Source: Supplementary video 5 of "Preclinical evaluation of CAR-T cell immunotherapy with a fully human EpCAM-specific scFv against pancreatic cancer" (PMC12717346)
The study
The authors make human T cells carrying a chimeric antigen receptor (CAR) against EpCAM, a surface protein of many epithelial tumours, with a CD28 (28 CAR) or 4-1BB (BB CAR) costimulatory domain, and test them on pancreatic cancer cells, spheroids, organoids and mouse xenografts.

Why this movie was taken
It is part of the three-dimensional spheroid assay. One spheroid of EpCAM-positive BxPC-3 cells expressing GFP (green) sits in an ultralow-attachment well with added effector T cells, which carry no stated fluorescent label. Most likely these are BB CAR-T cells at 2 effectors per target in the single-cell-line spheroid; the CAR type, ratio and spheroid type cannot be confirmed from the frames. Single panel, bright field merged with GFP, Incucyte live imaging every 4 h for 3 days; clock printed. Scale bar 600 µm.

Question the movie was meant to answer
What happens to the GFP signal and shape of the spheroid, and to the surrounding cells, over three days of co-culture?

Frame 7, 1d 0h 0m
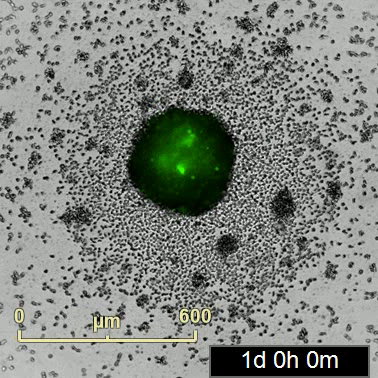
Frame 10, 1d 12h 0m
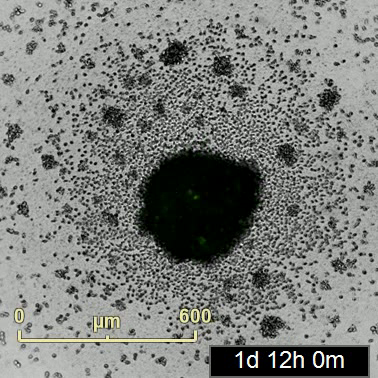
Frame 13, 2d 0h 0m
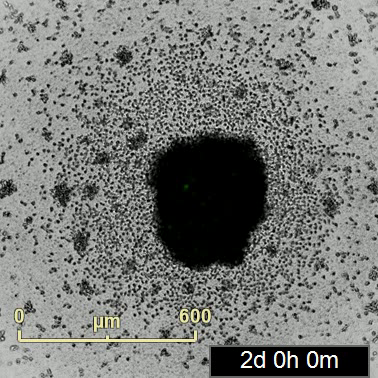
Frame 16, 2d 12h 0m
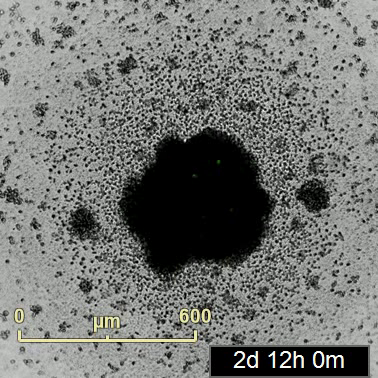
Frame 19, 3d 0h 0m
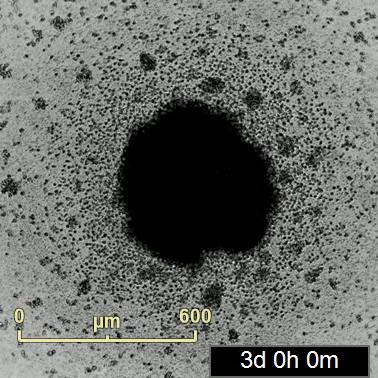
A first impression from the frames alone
The mass more than doubles its projected area as its GFP disappears, probably by absorbing T-cell clumps. Seen: the mass is about 350-365 µm wide until roughly 28-32 h and about 535 by 560 µm at 72 h, with nearly all GFP already gone by 36 h. The clearest docking case runs from 28 to 36 h. Two separate clumps off one side at 28 h are followed by a two-lobed clump touching the rim at 32 h, then by a shoulder on that side at 36 h with the clump gone. Inference: clumps meet, dock and coalesce with the dying tissue, so spheroid size in bright field would report T-cell build-up instead of tumour burden. Alternatives are swelling or flattening of loosened tissue and T-cell proliferation within the mass. Clump identity across 4-h gaps is not certain.

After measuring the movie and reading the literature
Tumour ball keeps spreading after its glow fades
In two of the three wells measured where engineered T cells attacked a pure tumour ball, the ball's dark outline grew to more than twice its first area, mostly after its green tumour signal was nearly gone; whether piled-up T cells, loosened dead tissue or both fill it was not tested.

What fills the growing mass could not be tested: there is no T-cell label, section or side view. Two indirect tests of the first reader's idea, absorption of T-cell clumps, did not support it.

The growth itself is real. In the main movie the dark outline is 107,000 µm² at the start, 117,000 at 32 h and 255,000 at 72 h, and three thresholds agree. Green tumour signal is 24% at 24 h and 3% at 36 h, so about 83% of the growth follows near-loss of the tumour reporter. Of three single-spheroid CAR movies measured, two more than double (2.39- and 2.21-fold) and one, with slower killing, grows 1.28-fold. Two mixed-spheroid CAR movies enlarge earlier, before GFP falls. In a mixed-spheroid control, area and GFP rise together. Single-spheroid controls were seen only as Fig. 3A thumbnails, which show no such black mass.

The clump story is weak. The best case, at 28-36 h, has a clump of 18,200 µm² near the rim and a later gain of 15,200, but the new shoulder is off the clump's angle and clumps still lie further out at 36 h. Across 21 clump cases in this movie only 6 had above-average outgrowth at the clump's angle; in MOESM7 it was 10 of 20, no better than chance. That test also missed the visible case, so it cannot disprove docking. Nearby clump area did not predict the next gain in any of four movies, and the outside stock did not run down. In favour, MOESM7 shows a clump that looks half fused, and clumps near the rim turn over far more in the two strong CAR wells (14 of 21, 17 of 20 gone by the next frame) than in the control (9 of 52); moving away fits as well.

A rough volume budget says the T cells probably added could supply about a ninth of the extra volume of a sphere. Flattening, loosening or T-cell division must contribute. The paper reports CAR-T proliferation on these cells and itself suggests killing loosened its mixed spheroids. A mixture is the likeliest reading.

The source displays the large masses in Fig. 3A but plots GFP only. The nearest paper, PMC8744335, already reported spheroids enlarging while CAR T cells killed them, and warned that size misleads. What is left as new is the late timing after signal loss, seen in two wells. This is a new case of a known kind and of modest interest.

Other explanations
1. Loosening/flattening/swelling alone, about 20%. For: volume budget, PMC12839577, the source's own loosening remark. Against: outline stays dense and compact; some clumps appear to fuse. Height never measured.
2. T-cell build-up and division alone, about 10% (clump docking is one route of it). For: CFSE dilution on BxPC-3. Against: needs about 3 doublings and near-complete recruitment for a sphere; outside stock persists. No label.
3. Surviving GFP-negative tumour growth, under 5%. Against: growth is largest where killing is fastest.
4. Threshold, zoom or illumination artefact, under 3%. Against: three thresholds agree, scale bar constant.
5. T cells merely overlapping the rim in projection. Cannot be excluded; would inflate area without joining.

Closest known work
Nearest: PMC8744335 (opened). HER2-CAR T cells made BT474 spheroids significantly larger at 24 h while stain showed killing; the authors cite swelling and bound CAR T/dead cells and warn that size contradicts fluorescence. Same: size rises during killing and misleads. Left as new: only the 3-day course, with most growth after the tumour signal is nearly gone, in another tumour and CAR.
PMC12839577 (opened): B7-H3 CAR T, lateral diameter 300 to 450 µm over 9 days with side-view collapse. Same: widening. Differs: slower, read as disintegration.
PMC9166723 (opened): antigen-dependent CTL accumulation on spheroids. Differs: ends in fragmentation, no enlargement in the passages read.
PMC7669268 (opened): CTL/CAR-T swarming to tumouroids. Differs: recruitment, not size.
PMC12520373 (opened): NK spheroid protocol; nothing matching in the passages read.

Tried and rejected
- Clump-angle outgrowth test: null in MOESM7, MOESM9 and control, opposite in sign in main (6 of 21 positive); it misses the visible case, so it is uninformative rather than a disproof.
- Near-clump area against next gain: no significant correlation in 4 of 4 movies.
- Depletion of outside clumps: not seen.
- Detected outside cells fall from 3,230 (4 h) to about 2,130-2,200 (60-68 h), then 2,485 at 72 h; resolution-limited and partly covered by the mass.
- My first reading that 18.2k clump against 15.2k gain shows capture: weakened by the angle mismatch and by clumps still present further out at 36 h.
- Mixed CAR movies as repeats: rejected, early growth and a second cell type.
- The E:T trend rests on one well per condition and on my own matching of files to conditions.
- A check printed nothing and a check was cut off; rerun as 17 and 22.

